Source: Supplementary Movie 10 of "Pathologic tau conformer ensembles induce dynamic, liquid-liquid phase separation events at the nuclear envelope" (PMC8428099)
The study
The authors take brain extract from aged mice carrying human tau with the P301L mutation, use it to seed human HEK293-derived reporter cells, and study the tau inclusions that form and their effects on the cells. The reporter is the four-repeat domain of human tau with two disease mutations, fused to YFP. ES1 is a stable single-cell clone isolated from seeded reporter cells; it carries tau inclusions of varied shapes.

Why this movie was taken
It is a fluorescence recovery after photobleaching (FRAP) test on live ES1 cells. Five reference images come first, then regions including tau inclusions on the nuclear envelope are repeatedly bleached and imaging continues. Single greyscale panel, confocal; bright signal is taken to be tau-YFP. The bleached regions are not marked in the two frames seen, and it is not stated whether the view is one focal plane or a projection. One frame every 30 s for 30 min; the printed clock runs 00:00 to 30:00 (min:s). Scale bar 10 µm.

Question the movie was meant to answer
What happens to tau signal at the nuclear envelope after bleaching, and how do tau inclusions in these cells behave over half an hour?

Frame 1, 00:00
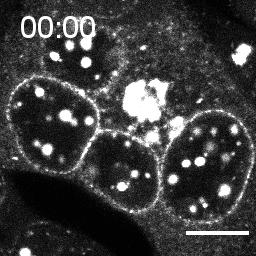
These HEK293-derived cells carry tau in several assembled forms at once. Their reporter is tau's four-repeat domain, the part that normally binds microtubules and also forms the core of amyloid filaments, here with two disease mutations and YFP. In seeded cells, assembled tau can recruit soluble reporter and template its misfolding, and ES1 cells pass on this state as they divide.

In this pre-bleach reference image, tau-YFP outlines three nuclei with thin, beaded rims, while a fourth nucleus above them has a fuzzier edge, probably because it is cut at a different height. The nuclei also hold compact, mostly round inclusions in an otherwise dark nucleoplasm. Between them, the cytoplasm contains a lumpy aggregate about 7 µm across, smaller deposits against the nearby envelopes, and a dim, grainy tau pool. I see no clear borders between the clustered nuclei, so they may share one cytoplasm, but tau-YFP does not mark the plasma membrane.

Bleaching will destroy YFP fluorescence without removing the tau. Returning signal would mean that unbleached tau has moved in, by exchange or new deposition; a lasting gap would suggest stably held tau, or too little mobile tau to replace it. The beading could reflect small assemblies near nuclear pores, but this frame cannot show that.

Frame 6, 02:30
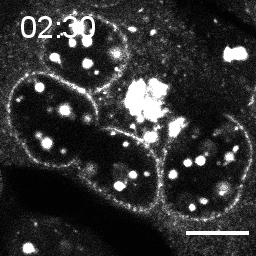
Before bleaching, the tau at the envelope is a standing structure: through two minutes of reference images the rims stay continuous and the nuclear inclusions hold their places, while small cytoplasmic specks shift or drift in and out of the plane.

By 02:30 bleaching has erased the tau-YFP along the border shared by two nuclei, and along part of the third nucleus's rim with nearby nuclear inclusions and cytoplasm. The nuclei have not fused; their border has only lost its fluorescence. Surviving rim ends abruptly at each gap, with no sign yet that tau slides in along the envelope.

The mobile tau loses signal far beyond these spots. Diffuse tau-YFP falls by about 40% on the far side of the leftmost nucleus and by about a quarter in the fourth, which keeps its rim, and it also falls unevenly through the cytoplasm; unbleached rims stay as bright and neighbouring cells change much less. Soluble tau therefore probably mixes through these nuclei and their cytoplasm while the rims hold theirs, which supports one shared cytoplasm. It also means slow recovery could partly reflect short supply.

The focal height probably changed too: the fourth nucleus's rim has sharpened, and a large inclusion in the third has blurred. Dimming of inclusions is therefore not all bleaching.

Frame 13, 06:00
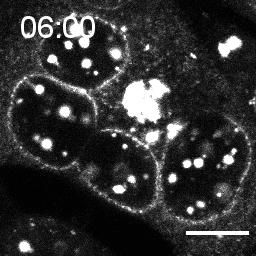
The cytoplasm is regaining its tau signal faster than the nuclear envelope is rebuilding its rim, though it is far from refilled. Beside the third nucleus, the bleached cytoplasm has recovered about 40% of its deficit against the surrounding cytoplasm and is still clearly darker. That is slow for soluble protein: in other cells, most free alpha-synuclein recovers within seconds (PMC3152574). Much of this grainy pool is therefore probably small assemblies or tau that keeps binding and releasing.

The missing rim has not returned with it, and the surviving rim has not crept into the gap. This favours envelope tau that is stably held or replaced slowly, although supply is still reduced. The border between the two touching nuclei also stays almost dark, and little cytoplasm separates them. The cytoplasm by the third nucleus brightens steadily with no second sudden loss, so fresh bleaching is unlikely to be holding its recovery down.

Bleached nuclear inclusions remain dim. Beyond a dim band that probably marks the edge of this cell, a two-lobed aggregate in the neighbour jumps about 1.7 µm and tilts as one piece between 05:30 and 06:00. Its lobes are therefore firmly joined; cytoplasmic movement probably turned it.

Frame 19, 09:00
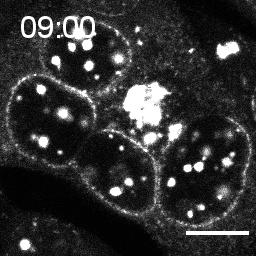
The envelope still barely rebuilds its tau rim, although the nuclei and the nearby cytoplasm are moving. The third nucleus keeps its gap beside grainy, partly refilled cytoplasm, and the border between the touching nuclei has at most a faint line. Surviving rim has not visibly spread into either gap, which again argues against fast sliding along the envelope.

Each nucleus carries its inclusions as a set. Those in the leftmost nucleus turn together by a few degrees and those in the third shift by about half a micrometre, with little change in spacing. The inclusions are therefore probably held by the nuclear interior, while cytoskeletal forces or cell movement shift the whole nucleus. In the neighbouring cell, the two-lobed aggregate swings back toward level without separating, and small specks wander independently.

Some bleached inclusions in the third nucleus brighten while the rim beside them does not. The clearest roughly doubles, from about a quarter to nearly half of its pre-bleach signal, as unbleached inclusions in that nucleus hold nearly steady. Slow exchange with soluble tau could do this, but a deeper inclusion nearby sharpens over the same interval, so tilt or focus probably contributes.

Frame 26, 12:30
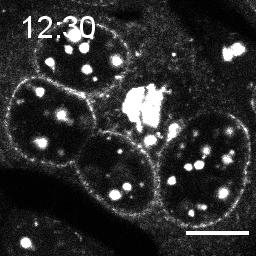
The nuclear envelope still replaces little of its bleached tau, even as the nuclei shift and bring different parts of themselves into view. The third nucleus has at most a trace of rim across its gap, and the border between the touching nuclei is still only a faint line. The surviving rims stay beaded and have not clearly spread inward.

In the third nucleus, a hazy lower inclusion becomes compact and bright by about 11:00, while several small ones in the leftmost nucleus fade. Opposite changes in neighbouring nuclei suggest tilt or vertical movement, not assembly and disassembly. The bleached inclusions near the gap look sharper, yet the clearest one levels off at about half of its pre-bleach signal. That would fit a small exchangeable fraction on a stable core, although focus could have produced part of the rise.

The large cytoplasmic aggregate now shows a dark cleft, so it is probably several packed pieces. They may be loosening, or the aggregate may have turned to expose an existing seam. The neighbouring cell's two-lobed aggregate moves and tilts again without separating.

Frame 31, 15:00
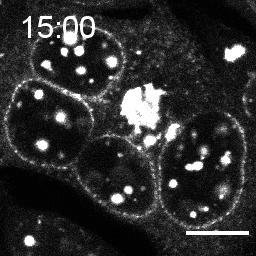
The envelope remains nearly static, with about half the recording elapsed: the border between the touching nuclei is still a faint line, and the third nucleus has only sparse specks across its gap. The cytoplasm beside that nucleus shows no new sudden loss, so envelope tau itself probably exchanges slowly, if at all.

The nuclei keep moving. The fourth slides about 0.7 µm with its inclusions as a set, while its lower rim sharpens. In the third, two central inclusions draw closer stepwise and appear joined by 14:30–15:00, as their combined length falls from about 3.5 to 2.9 µm. Liquid-like droplets would round up after fusing, but these keep a two-lobed outline. They may simply touch or overlap, because other inclusions toward that nucleus's outer side blur and its section narrows over the same interval, suggesting tilt, perhaps with some squeezing. Another outer inclusion brightens until its small satellite can no longer be told apart, which tilt could also produce.

The large aggregate's cleft is bridged along its lower half, which weakens the idea of progressive loosening; its pieces probably shifted together or turned. The neighbour's two-lobed aggregate also looks more compact, probably because it has turned.

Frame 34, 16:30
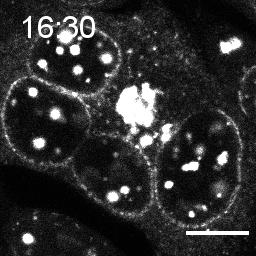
The joined tau inclusions in the third nucleus behave like solids in contact. After another 90 s they keep nearly the same length, about 2.8 µm, and still show a step between their lobes instead of rounding up. That favours touching or overlap over liquid-like fusion, although a viscous or gel-like material could also relax this slowly.

In the cytoplasm, the large aggregate's upper cleft widens while its lower bridge holds, and a deposit beside the third nucleus becomes clearly pinched into two lobes. Loosely packed pieces may be shifting, but turning could expose the same seams. More small specks appear between the fourth nucleus and the large aggregate; they may have moved into the plane, so they need not be new assemblies.

The bleached envelope gaps have still not refilled. The lower middle nucleus's upper rim also turns patchier, which could reflect tilt or focus. Most structures shift together, probably partly from drift of the sample, so I would not assign all of this movement to the cells.

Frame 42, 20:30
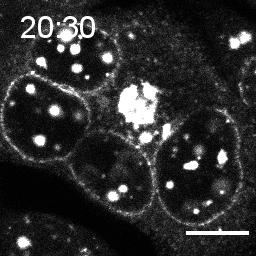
The envelope still does not rebuild its tau rim: the border between the touching nuclei is a faint line, at roughly an eighth of its pre-bleach signal, and the third nucleus has only faint specks across its gap, some 18 minutes after the gaps first showed. Slow exchange remains the best reading.

The third nucleus is rotating within the cell. Its inclusions have turned together in the plane by about 8° since 12:30, and its surviving rim end turns with them, so that end's new position is not tau spreading into the gap.

Cytoplasmic aggregates keep turning while staying in one piece. The neighbouring cell's aggregate shifts by more than a micrometre and shows its two lobes again, still joined. The deposit beside the third nucleus loses its pinch and looks like a single rod against the envelope, so its two-lobed look probably came from orientation rather than splitting. Most small specks beside the fourth nucleus are gone by about 18:30, while a faint inclusion appears in the leftmost nucleus; movement through the plane explains both more simply than dissolution and assembly.

The third nucleus's joined inclusions shorten from about 2.8 to 2.3 µm and look smoother. That weakens my case for rigid solids in contact: slow, gel-like relaxation is possible, but tilt would look the same.

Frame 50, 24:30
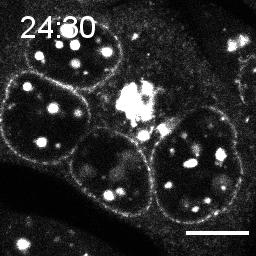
The envelope still holds its tau gaps about 22 minutes after they first showed, even as sharper focus improves the view. The fourth and lower middle nuclei regain crisp, more continuous rims. The border between the touching nuclei becomes a clearer line too, but reaches only about a fifth of its pre-bleach signal, and the third nucleus's gap stays almost empty. The return of the lower middle nucleus's upper rim argues that its earlier patchiness came from tilt or focus, not further bleaching.

The nuclei shift by different amounts. The fourth moves almost a micrometre with its inclusions as a set, so sample drift alone cannot explain it. The third keeps rotating slowly, and its outer rim bends inward between about 22:00 and 24:30 without breaking, so forces in or around the cell probably deform it. An inclusion in the leftmost nucleus sharpens gradually, probably coming into the plane.

The third nucleus's joined inclusions form a smoother oval about 2.2 µm long. Slow, gel-like relaxation becomes more plausible, but turning still fits. The rod beside its envelope becomes a rounded bright piece with a dim, fan-shaped extension in the bleached zone. The rod probably turned; the fan may be bleached or out-of-focus tau.

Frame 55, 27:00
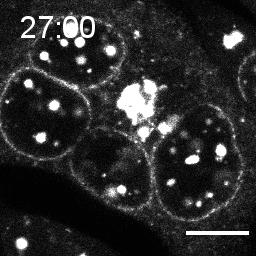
The whole cluster of nuclei is shifting, turning and probably tilting, while the envelope still does not replace its bleached tau. The leftmost and third nuclei move about half a micrometre or more in the same direction and the fourth slides sideways by more, yet the big inclusion in the neighbouring cell barely moves. The third also turns another few degrees, carrying its inclusions and surviving rim end with it. Movement inside the cell, rather than sample drift, therefore probably accounts for most of this.

In the lower middle nucleus, one of two adjacent inclusions blurs from about 26:00 while its partner becomes brighter and more compact. Tilt or vertical movement explains this better than tau passing between them. An inclusion in the leftmost nucleus also fades as a new speck appears near its opposite rim.

The third nucleus's joined inclusions keep their length of about 2.2 µm without rounding further, so any gel-like relaxation is slow or stalled. The neighbour's two-lobed aggregate becomes compact again, probably by turning. Both rim gaps remain nearly empty about 24 minutes after they first showed, while the surviving rims persist.

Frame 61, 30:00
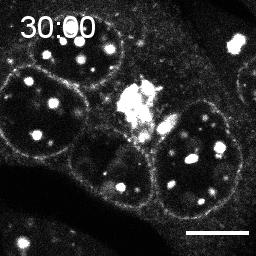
The recording ends with the envelope still not having rebuilt its tau rim: both gaps stay nearly empty about 27 minutes after they first showed, although the cytoplasm beside the third nucleus has regained most of its lost contrast. Most rim tau therefore probably exchanges very slowly, though limited supply between the touching nuclei could add to this.

The third nucleus has now turned by about 20° since 02:30, mostly after 12:30. Its surviving rim reaches nearer the tip of the nucleus for this reason: relative to the inclusions, the rim's end has stayed within a few degrees of where bleaching left it. The tau at the envelope is therefore carried by the rotating nucleus without measurable spreading.

The deposit beside the third nucleus regains its rod shape as its dim fan brightens along its length from about 28:30. The fan was thus more likely an out-of-focus end of the rod than bleached tau, and turning explains its return better than new assembly. The neighbour's aggregate also swings to a steeper angle in one piece.

In the lower middle nucleus, the hazy inclusion nearly vanishes while a small one beyond its partner appears, consistent with continued tilt. The third nucleus's joined inclusions stay near 2.2 µm long and oval, so slow relaxation remains unproven.

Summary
ES1 cells maintain assembled tau in several places that exchange and move differently. At 00:00, tau-YFP forms beaded rims on the nuclear envelopes, compact nuclear inclusions, lumpy cytoplasmic aggregates and a dim mobile pool. In this study's control movie of reporter cells given seed-free extract, tau-YFP is diffuse and forms no rims. By 02:30 bleaching had erased parts of the rims, and mobile tau had dimmed far beyond them. The bleached cytoplasm then recovered slowly, by about 40% of its lost contrast at 06:00 and most of it by 30:00. The rims did not follow: both gaps stayed nearly empty, while unbleached rims persisted. Rim tau is therefore probably held stably or replaced very slowly.

Meanwhile the nuclei moved and probably tilted, carrying their inclusions largely as sets; the third rotated by about 20°, mostly after 12:30. Its surviving rim turned with it without spreading into the gap. Two of its inclusions looked joined by 15:00, then became a smoother oval. Cytoplasmic aggregates turned without clearly breaking apart. Many inclusions faded or appeared, and movement through the focal plane explains most of this better than dissolution or assembly.

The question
The movie answers it in large part. Bleached envelope tau shows little recovery over about 27 minutes: compare the intact rims at 00:00 with the gaps at 09:00, 15:00, 24:30 and 30:00. The border between the touching nuclei reaches at most about a fifth of its pre-bleach signal, at 24:30, when focus is also sharper. Cytoplasmic recovery and persistent neighbouring rims argue against general loss of signal. No second sudden loss follows 02:30, so the repeated pulses were probably delivered together. The changing focus still prevents a reliable exchange rate or immobile fraction, and limited supply could contribute between the touching nuclei.

Inclusions mostly persist and move as coherent bodies. The clearest bleached nuclear inclusion rises from about a quarter to about half of its pre-bleach signal by 10:00, then levels off. That suggests a small exchangeable part on a stable core, but focus could have contributed.

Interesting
1. Nuclear inclusions largely keep their spacing while a nucleus rotates by about 20°. They may be anchored to chromatin or a nuclear body; in another tau biosensor line, nuclear aggregates form in nuclear speckles (PMC12934672, preprint). I am confident of the shared movement, not of the anchor. Three-dimensional tracking with chromatin and speckle markers, before and after speckle disruption, would test this.

2. The third nucleus's joined inclusions shorten from about 2.9 to 2.2 µm between 15:00 and 24:30. This could be slow, gel-like coalescence, but tilt is equally plausible, so my confidence is low. Fast z-stacks, with bleaching of half the joined body, would separate shape change from turning and reveal internal mixing.

3. One bleach dims diffuse tau in all four nuclei, yet the hole in the nearby cytoplasm takes minutes to fill. Perhaps a fast soluble fraction mixes through one multinucleate cell while a slower fraction sits in small assemblies. I am fairly confident of the widespread dimming, less so of the explanation. A membrane dye, with fast FRAP in seeded and unseeded reporter cells, would test it.

